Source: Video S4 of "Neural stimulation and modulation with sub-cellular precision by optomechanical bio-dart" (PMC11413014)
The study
The authors make micrometre-sized "bio-darts" from the spiky tips of sunflower pollen grains (conical, about 7.5 µm long, tip about 170 nm, base about 3.1 µm). They use 808 nm laser light from a flat-ended tapered optical fibre probe (end about 15 µm wide), held on a micromanipulator, to apply optical force to the darts, and test them as a mechanical stimulus for neuronal cells.

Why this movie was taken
It is an example of an attempt to aim one dart at one cultured neuronal cell. The cell type is not stated for this movie; the related experiments use HT22, a mouse hippocampal neuron line. Single bright-field view with no fluorescent marker. The fibre probe is the horizontal rod at the left edge; a yellow arrowhead labels the bio-dart near its end in the first frame. Cells lie to the right, and small dark particles are scattered in the medium. Scale bar 20 µm. No clock is printed, and the frame interval and laser power are not stated.

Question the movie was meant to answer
How does the dart behave in front of the fibre, and what is its position relative to the cell over time?

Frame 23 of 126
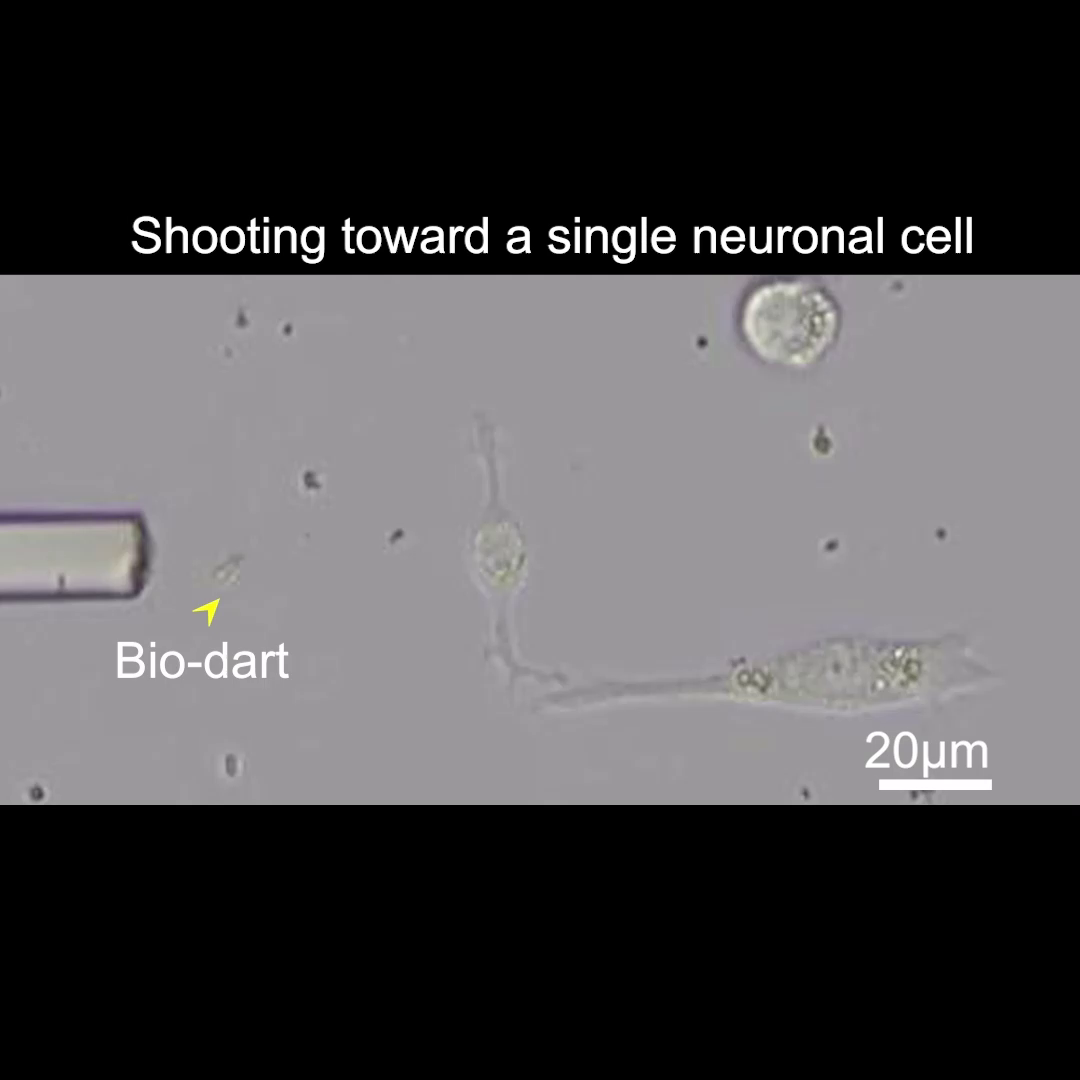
The target is a living, adherent neuronal cell, and the projectile is a spine broken from a sunflower pollen wall. Such walls are made largely of sporopollenin, a tough polymer that keeps its conical shape in medium. Light leaving the fibre should transfer momentum to the dart as it is scattered and refracted, pushing it along the beam against viscous drag; at this scale inertia is negligible, so the dart should all but stop when the force does. In other neurons, poking or stretching the membrane can open mechanosensitive channels such as Piezo1 and let calcium in. Without a calcium reporter, this movie can test only delivery and any visible change in cell shape.

For now the dart lies free in the medium, roughly 12 µm beyond the fibre and over 40 µm short of the nearest cell, its narrow end angled obliquely rather than squarely at the soma. That cell, probably the target, is bipolar, with a compact soma and two thin processes, one branching close to the process of a larger spindle-shaped neighbour; whether they touch is unresolved. Both look spread and intact. A third cell is rounded, so it is weakly attached, dividing or unhealthy. Nothing shows yet whether the laser is on.

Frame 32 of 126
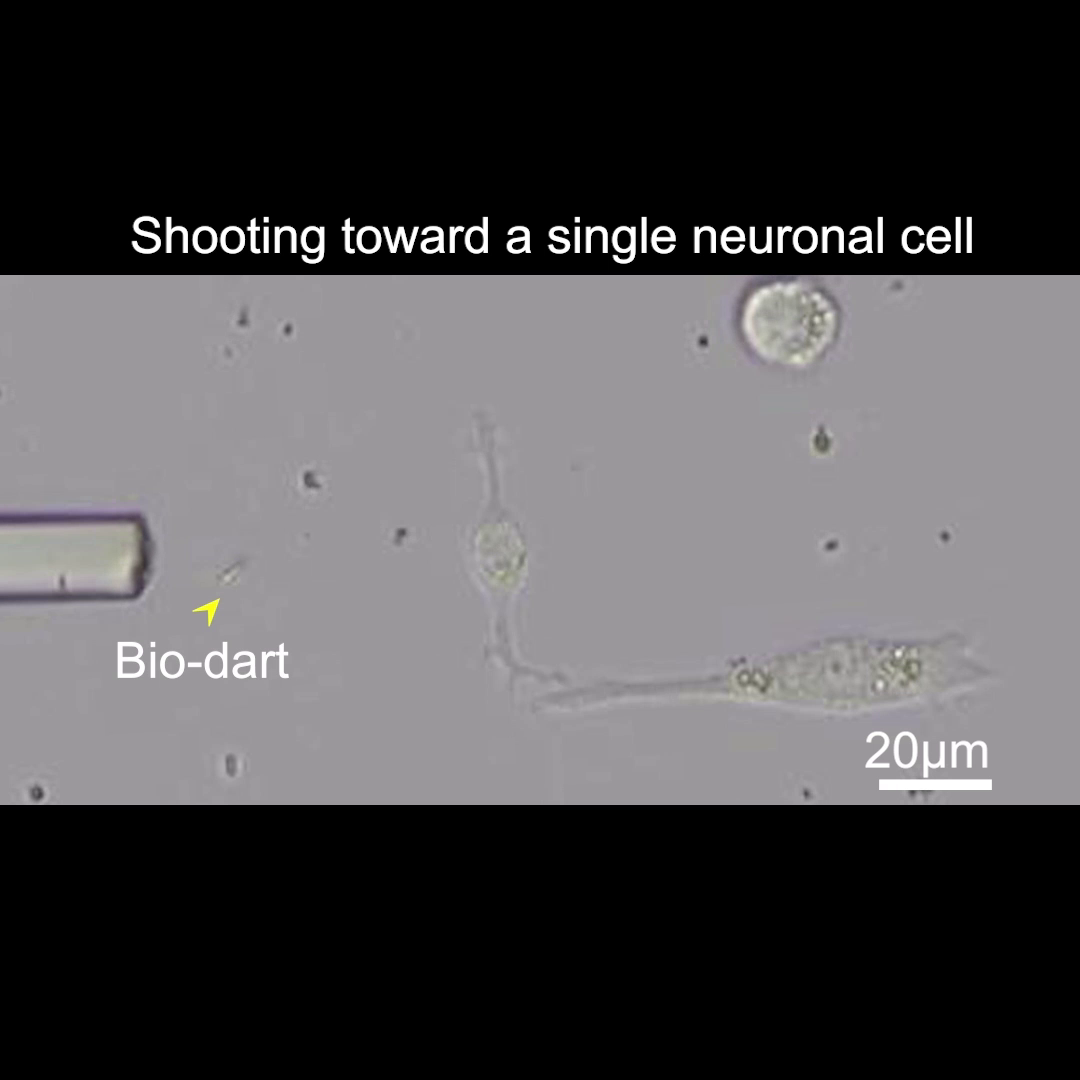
The dart is still waiting, not flying. It stays about 12-15 µm beyond the fibre, well short of the cell, with its narrow end still oblique to the fibre axis. Its outline wavers slightly, probably from thermal rocking or a small focus change, with no sustained advance or turn toward the soma. Because it lies within the projected width of the fibre end, effective illumination should push it forward. The laser is therefore probably off or too weak, though weak adhesion to the dish or a height mismatch with the beam could also hold it.

Two small particles, one in front of the bipolar cell and one far beyond it, each shift by just under 1 µm away from the fibre while others stay put. Diffusion or faint flow near the dish could explain this, so such small steps are not evidence of optical propulsion. The bipolar cell and its spindle-shaped neighbour keep their somata and processes unchanged, giving an untouched baseline.

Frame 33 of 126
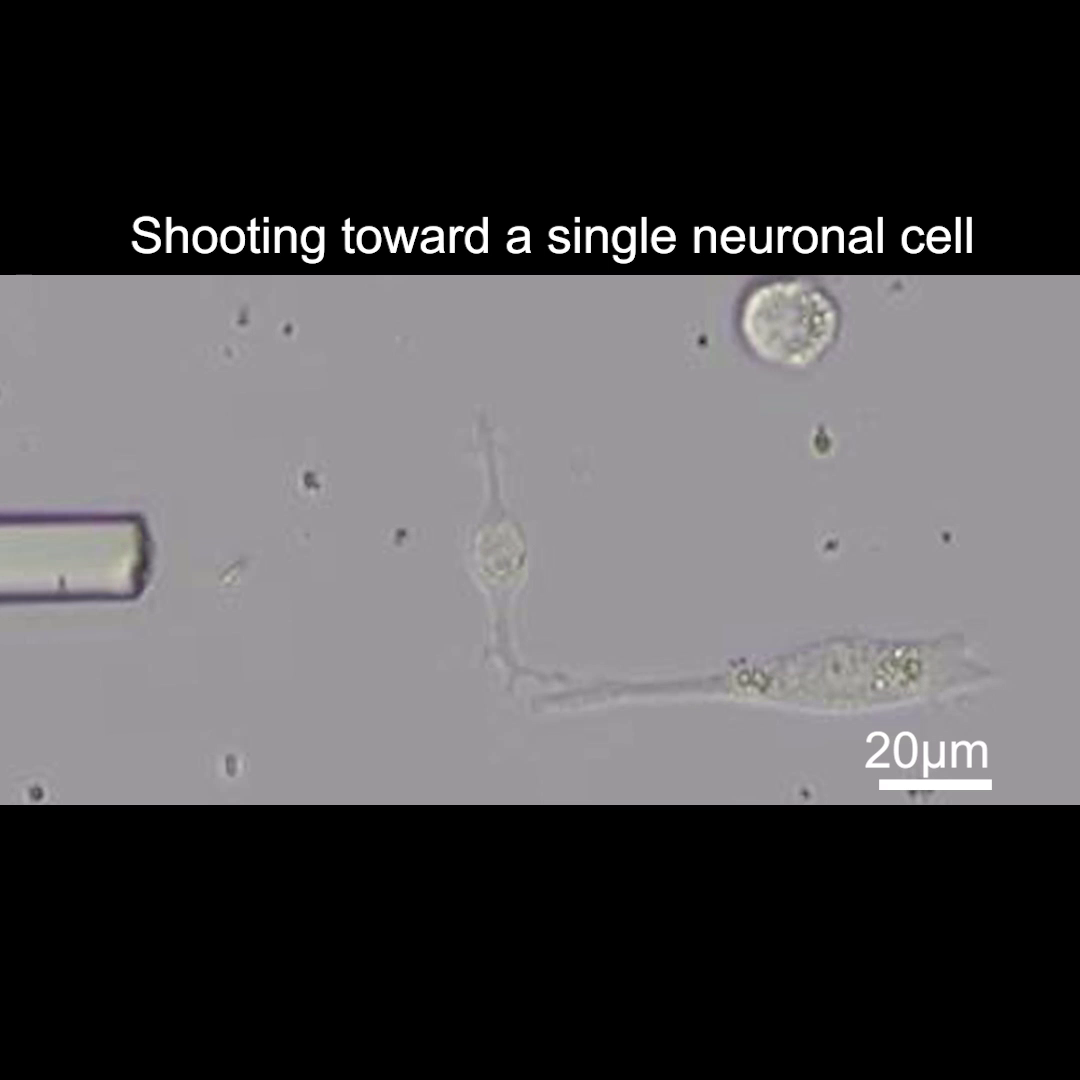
The dart has still not been launched. It keeps the same distance from the fibre and the same oblique angle, with no measurable step toward the bipolar cell. The only clear difference is that its label has been removed, which is video editing and says nothing about when the laser comes on.

A dart this small has almost no inertia in water, so it would start moving almost as soon as the optical push exceeded drag and any adhesion to the dish. Its stillness across one frame therefore fits no effective force yet, but the interval is too short to separate a laser that is off from slow motion or a dart held to the surface.

The bipolar cell and its spindle-shaped neighbour keep their somata and processes in place; their faint texture differences are within image noise. Neither has been touched, so this still serves as the pre-stimulus baseline.

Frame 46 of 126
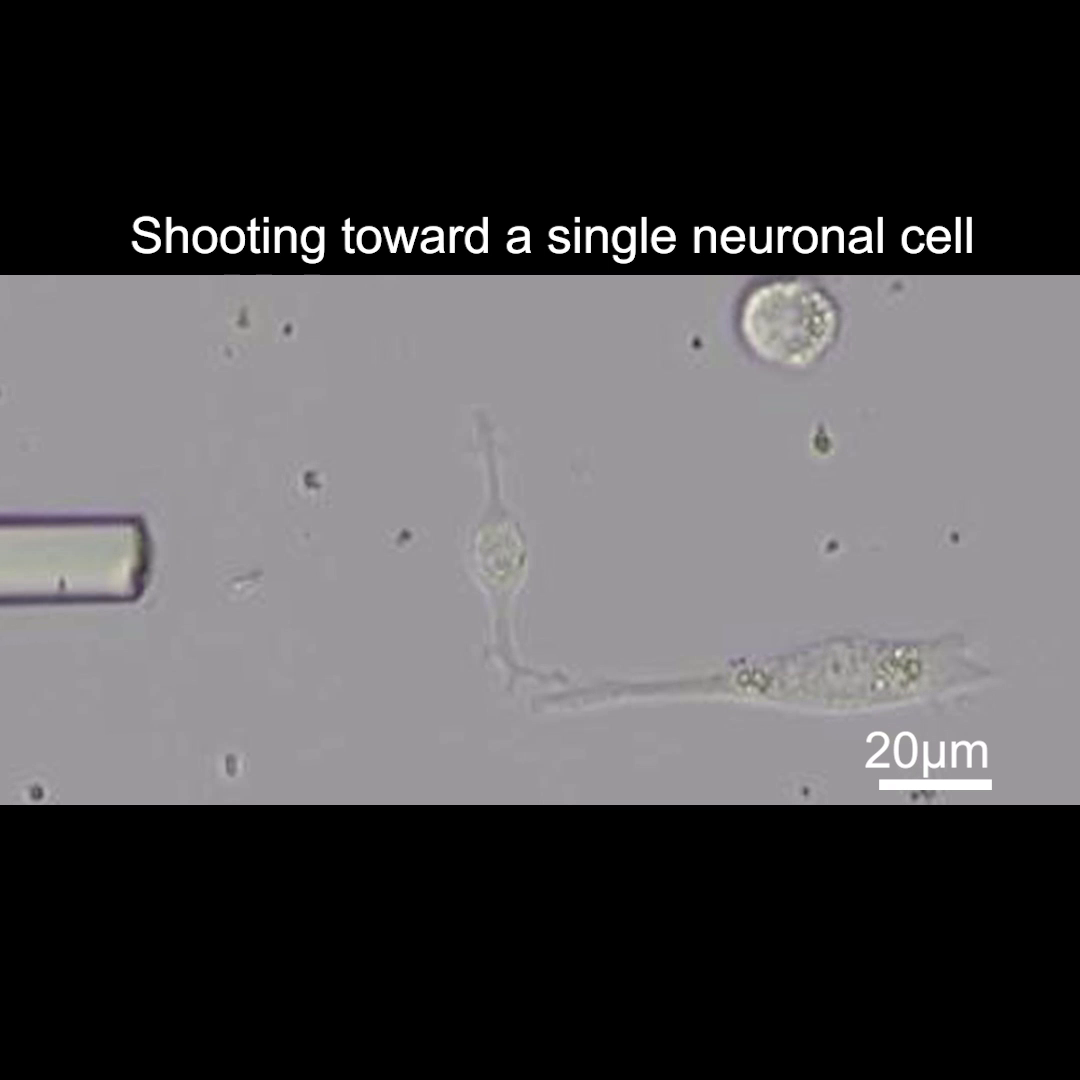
The dart has begun to move: it creeps forward while turning toward the fibre axis. Over the interval it advances about 2.5 µm, and its narrow, leading end swings from roughly 45° to nearly 30° off the axis. Both changes build gradually and in one direction, so this is more than rocking and argues against firm adhesion to the dish. Light pressure on an elongated, tapered sporopollenin body would give both forward push and an aligning torque, so the laser is probably now acting, though weakly. Diffusion remains possible because the time scale is unknown, and so does flow along the beam: the two free particles nearest the fibre axis also move forward, by about 0.7 and 1.6 µm. A uniform current fits less well, because a free particle near the rounded cell drifts almost 1 µm the opposite way and many others, probably settled, stay put.

The dart also slips about 1.5 µm sideways, away from the line to the bipolar soma, so better alignment is not yet better aim. Its tip remains more than 35 µm away. The bipolar cell and its neighbour keep their somata and processes unchanged, as expected before contact.

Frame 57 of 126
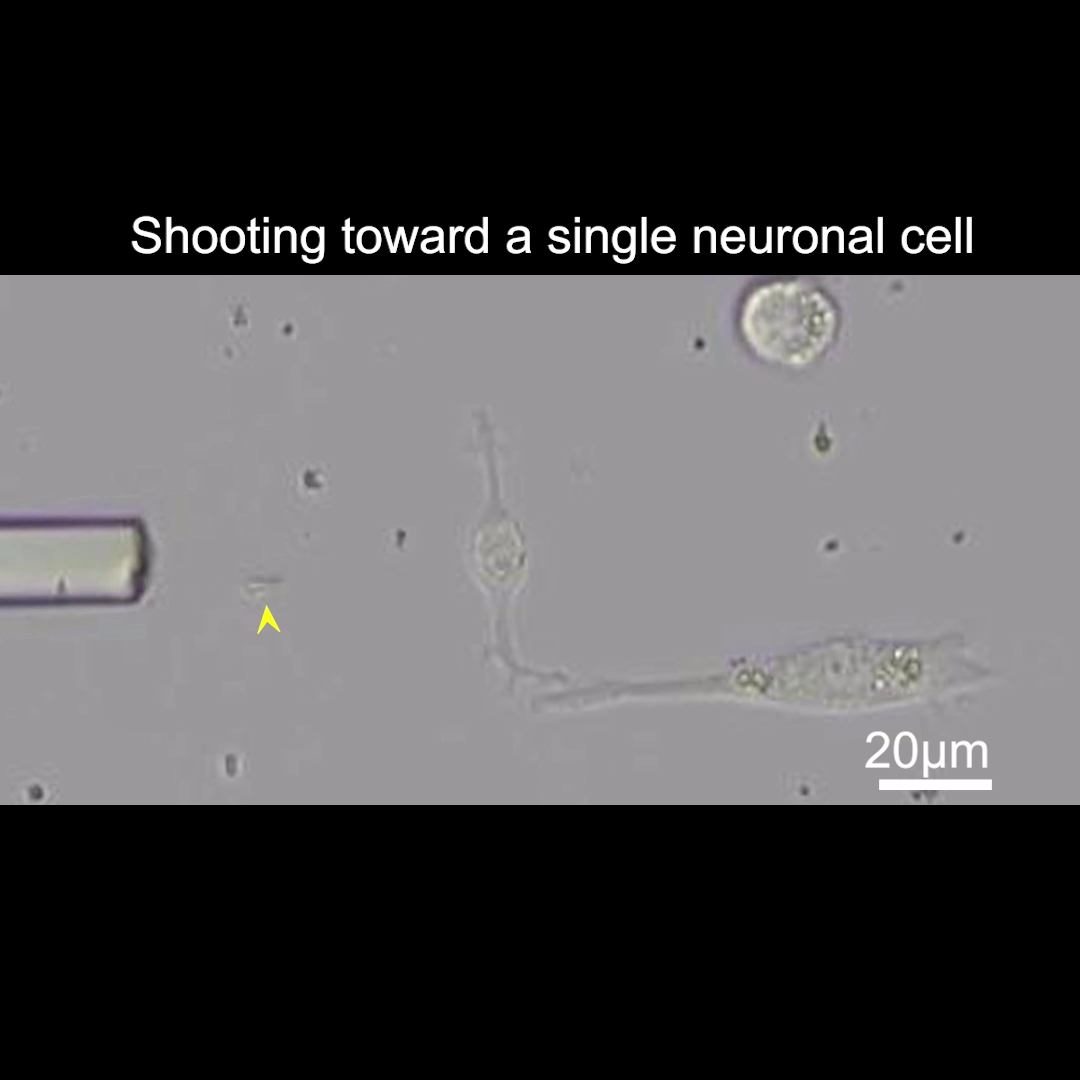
The dart is now being steered as well as pushed. It turns almost parallel to the fibre axis, narrow end toward the cell, and most of that turn comes early; it then holds this heading while creeping forward about 3 µm in small, same-direction steps. Alignment that persists during advance is hard to explain by thermal rotation, so it strengthens the case for weak optical force and torque on the tapered body. Nearby particles shift less than 1 µm in mixed directions, the one ahead of the dart even slipping back, so flow along the beam explains this stretch less well than the last. Fading contrast suggests the dart is also tilting or changing height.

Aim has improved in angle but not in lateral position. The dart slips about 0.7 µm sideways, but the fibre itself drifts roughly half as far in the same direction, so the dart's offset from the fibre axis grows only slightly and it remains within the fibre's projected width. A straight path would meet the edge of the bipolar soma near the base of its branched process, still roughly 34 µm ahead. Both neighbouring cells keep their shape, as expected without contact.

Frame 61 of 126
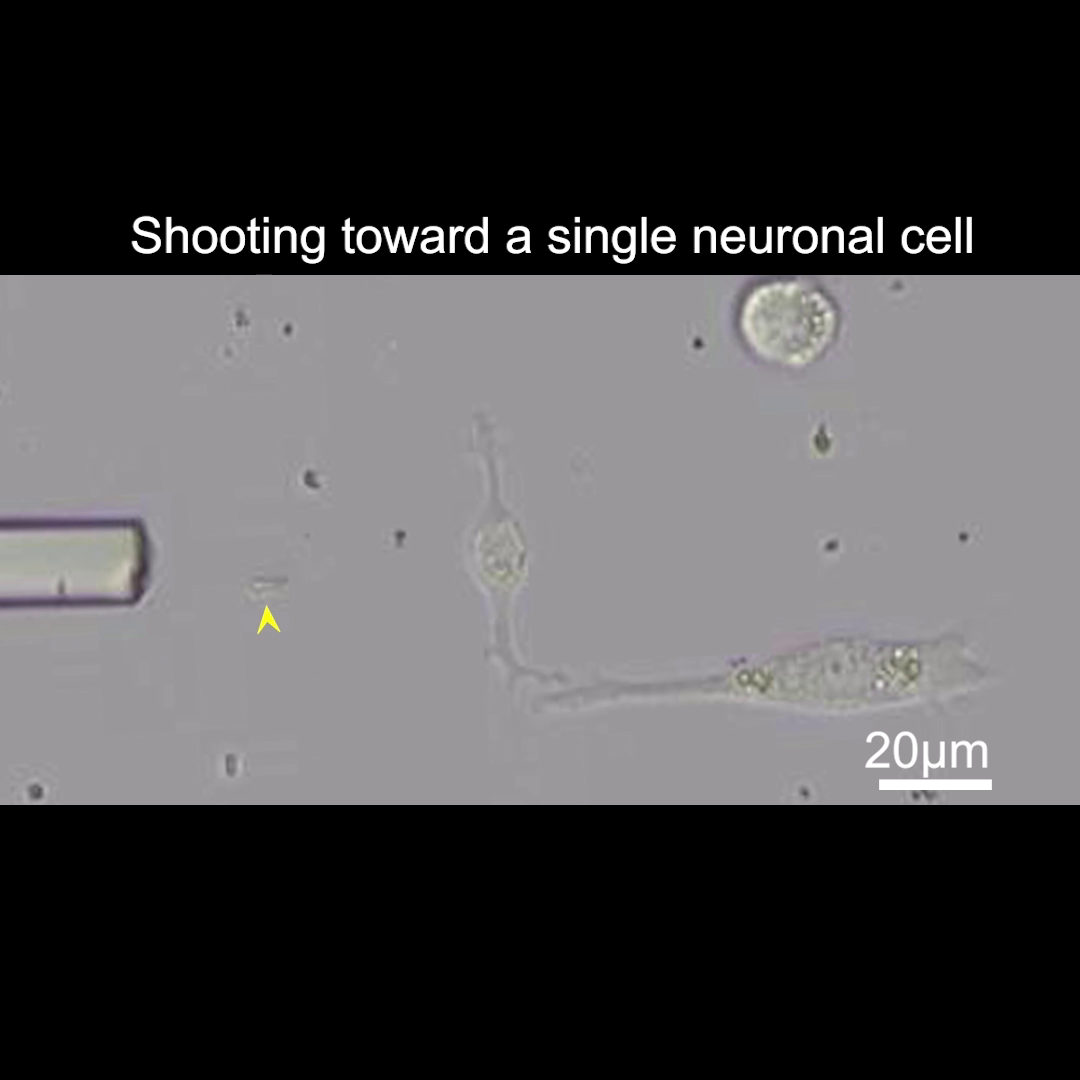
The dart keeps creeping toward the bipolar cell, advancing nearly 1 µm at about the same pace as before while staying almost parallel to the fibre axis. A steady, slow advance is what a weak push balanced by viscous drag would produce. The fibre end does not advance with it, slipping only about 0.2 µm sideways, so the dart is separating from it rather than being carried along.

This interval alone is not proof of optical propulsion. A free particle far beyond the bipolar cell moves almost 1 µm the same way, although others near the same line, probably settled on the dish, stay put. Local flow or diffusion could therefore contribute. The stronger evidence remains the dart's sustained forward motion and alignment over the longer run.

The dart's tip is still about 33 µm short of the soma, on a line that would meet its edge near the branched process. Neither the bipolar cell nor its spindle-shaped neighbour visibly changes shape, so there is no sign of a cell response before contact.

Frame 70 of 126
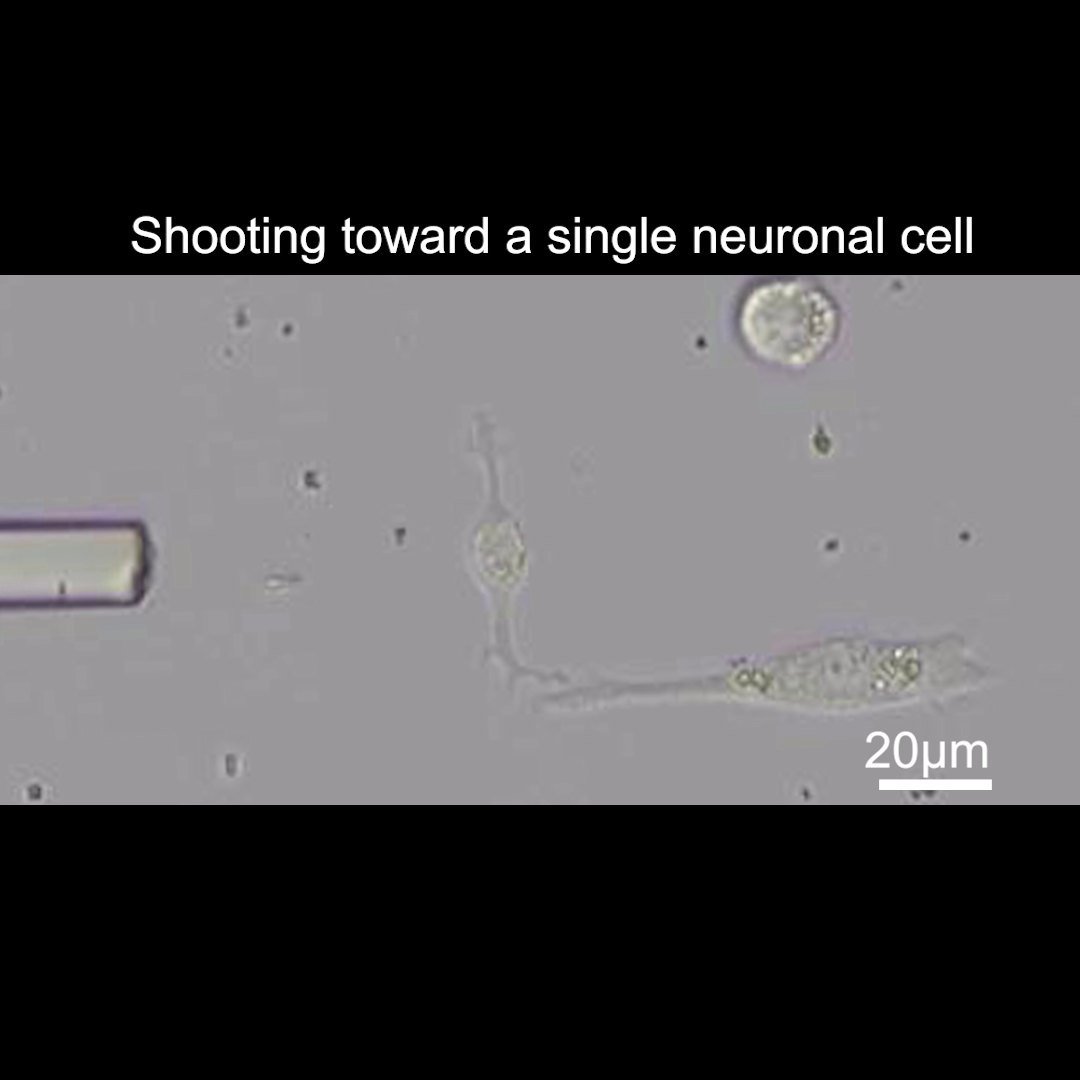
The dart keeps advancing under what is probably a weak optical push, covering 2-3 µm toward the bipolar cell at about its earlier pace per frame, perhaps slightly faster. The movement is spread across several small forward steps with no sudden launch, as expected where viscous drag balances a modest force. A particle closer to the target hardly moves, and the largest drift I can see elsewhere is about 0.6 µm, so general flow is a poorer explanation than before; settled particles, however, would not report flow well.

The sideways drift has stopped, perhaps reversing by about 0.5 µm toward the fibre axis, though that is close to measurement error. The narrow end still leads within roughly 10-15° of the axis. The slightly shorter, sharper outline probably reflects tilt or a height change.

The tip remains about 31 µm from the bipolar soma. That cell and its neighbour keep their shape and processes, so delivery is still incomplete and no mechanical response is being tested.

